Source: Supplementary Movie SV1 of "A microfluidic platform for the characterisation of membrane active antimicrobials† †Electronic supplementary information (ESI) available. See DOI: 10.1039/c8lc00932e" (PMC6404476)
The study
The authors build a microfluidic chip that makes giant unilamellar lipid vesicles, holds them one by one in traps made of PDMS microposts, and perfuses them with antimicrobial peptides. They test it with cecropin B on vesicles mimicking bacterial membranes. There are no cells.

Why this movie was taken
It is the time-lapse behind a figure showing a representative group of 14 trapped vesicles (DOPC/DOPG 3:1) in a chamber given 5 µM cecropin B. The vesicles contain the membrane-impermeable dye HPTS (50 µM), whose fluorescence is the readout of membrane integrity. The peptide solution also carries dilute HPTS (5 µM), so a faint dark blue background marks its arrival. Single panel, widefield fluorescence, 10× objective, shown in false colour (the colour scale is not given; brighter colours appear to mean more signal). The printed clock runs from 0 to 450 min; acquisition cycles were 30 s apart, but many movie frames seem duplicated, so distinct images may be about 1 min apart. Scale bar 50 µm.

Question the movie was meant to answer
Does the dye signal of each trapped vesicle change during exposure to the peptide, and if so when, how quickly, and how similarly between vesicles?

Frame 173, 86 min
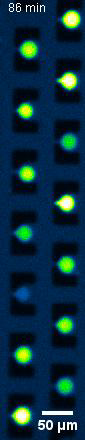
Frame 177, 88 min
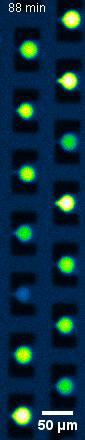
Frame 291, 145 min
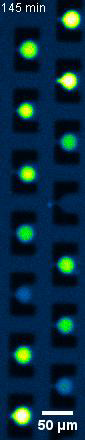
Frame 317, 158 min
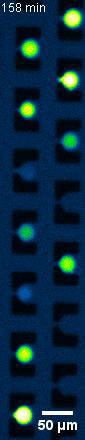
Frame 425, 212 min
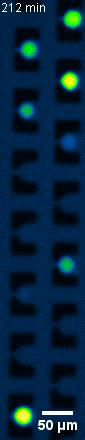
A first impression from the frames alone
Tip withdrawal appears to come before or with dye leakage in several vesicles. Seen: after long stability in peptide, upstream 6 loses its small tip between about 116 and 128 min and leaks at about 145. Upstream 4 loses its tip at 134-135 and dims at 136. Downstream 4 loses its tip at 140-142 and leaks at about 151. The faint downstream 5 looks rounder by about 141 and fades from about 160. The two survivors lose most of their tips between about 180 and 206 min, as their leak begins. Known: extra membrane area from inserted peptide should give slack and longer tips, so withdrawal points the other way. Inference: tension rises first, perhaps because membrane area is lost, because small solutes and water enter and swell the vesicle before HPTS can pass, or because bending properties change. A shape change could be an early sign of peptide action that the dye readout misses. Tips shortened earlier, during fluid exchange, without leakage, so flow is a real alternative.

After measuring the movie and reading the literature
Some trapped vesicles pull back before leaking
In one movie without a peptide-free comparison, 7 of 9 lipid vesicles that began with a tip in the trap gap pulled the tip back or shifted out of the gap 1 to 24 minutes before they leaked dye; why they did so is untested.

There is no peptide-free movie, membrane label or flow measurement, so the cause of what follows is untested. The sample is 14 vesicles in one chamber.

Each vesicle sits against a 5 µm gap with flow through it, and nine began with a tip pulled into the gap. I tracked edges relative to each vesicle's own brightness and corrected for stage motion. Seven of nine pulled back or shifted upstream before their dye fell. v11 jumped at 122 min and leaked from 144; v8 and v10 jumped at 140-142 and leaked from 152 and 163; v7 lost its tip one image before dimming; v12 moved slightly at 153 and leaked from 158; v4 and v6 moved slowly. v3 and v14 withdrew at about leak onset, where clipping and a focus jump blur the order. No dye was lost at the jumps of v8, v10 and v11, and no jump occurred in the first hour of peptide. So the first reader's order is real.

It is narrower than it looks. Four of the seven had only stubs left after fluid exchange, and v11's jump was chiefly a body shift. Clear tips were lost before dimming in 3 of 5 vesicles that still had them. Four of five initially tipless vesicles stayed still, but the comparison is p=0.02 or 0.09 depending on v1, and vanishes (p=1.0) if tips are judged just before the events. Steps fall in the same late period as leakage, yet matching each step to its own leak gives p=0.20. A link vesicle by vesicle is not shown.

Rising tension, from lost area or slight swelling, is my leading inference. v8 widened about 4 %, but others hardly did. Entry of small solutes is a weak cause, as both sides nominally hold the same buffer. Against tension, v8, v10 and v4 all moved just after v7 emptied, which suits local flow, and fast jumps suit unsticking from the wall. Tips also shortened at fluid exchange without leakage. During leakage some vesicles moved into the gap, others outward or not at all.

The source paper reports only dye; Fig. 3 shows tips without comment. The nearest opened paper describes fluctuating and tense states of liposomes under melittin. What is left as new is the order seen here. Tracking tips in the authors' 0 µM and 5 µM chambers would settle whether it matters.

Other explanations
1. Local flow/pressure change as neighbours burst or unseen vesicles in the 372-trap chamber empty, about 30 %. FOR: v8 and v10 step together at 140-142 just after v7 emptied (139), and v4 starts at 143, so 3 of the 7 early movers cluster after one burst. AGAINST: v11 steps at 122 before any leak in view; v3, v13, v14 do not step at 141 and v6 moves <0.3 px.
2. Release of the tip or body from the PDMS wall, about 20 %. FOR: 1-2 min jumps; in v11 the body moves with little shape change. AGAINST: slow withdrawal in v4, v6, v3; widening of v8. May coexist with tension.
3. Tip pinched off, about 5 %. AGAINST: summed dye does not fall and the body moves upstream; display scale uncertain.
4. Fluid-exchange or osmotic effect: explains the earlier shortening at 45-57 min (v6 left edge 2.8 px), perhaps slight dilution by water-dissolved peptide (inference); does not explain asynchronous later steps.
5. Dimming, clipping, focus, drift: cannot explain v8, v10, v11 (unclipped, no shared shift); unlikely for v7 (tip edge jumps in one image); may account for part or all of the timing in v1, v3, v14.

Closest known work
Nearest opened: PMC3705284, melittin on giant liposomes: membrane area grows, and before 'phased shrinkage' liposomes alternate between fluctuating and tense states. Same: peptide alters tension/area before destruction. Differs: free vesicles, high melittin, no dye timing, no trap.
PMC9280716 (opened in part): same group's second-generation chip, thousands of leakage events by HPTS, other peptides; a search of the article for tension, deform, swell and similar words found no shape analysis.
PMC9040846 (passages opened): review stating that magainin 2 induces membrane tension and that external tension speeds its pore formation; no cecropin or tip withdrawal in the passages read.
PMC7756778 (abstract only): vesicles deformed in microfluidic traps; no peptide leakage.
Micropipette studies of tongue length under peptides are recalled only; two guessed ids failed.
LEFT AS NEW: the observed movement of trapped vesicles out of the gap, or loss of the tip, minutes before cecropin B dye leakage. Its mechanism and predictive value are not established.

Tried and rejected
Own step predicts own leak: not supported (shuffle p=0.20 among 5 steppers; rank correlation 0.8, p=0.10, biased by ordering); p=0.01 against all 14 onsets is weaker evidence because v11's and v7's early steps fit only early leaks. Tipped vesicles move more than tipless: p=0.02 or 0.09 by initial tip, p=1.0 by tip still present at 80-110; post hoc, not claimed. Leakage reverses the movement: true for some only; my earlier statement from v6 and v12 is withdrawn as a general one. Dimming/clipping/focus as whole cause: rejected for v8, v10, v11, kept for v1, v3, v14. Duplicate frames: none identical. All ten searches used; no paper describing this event found.

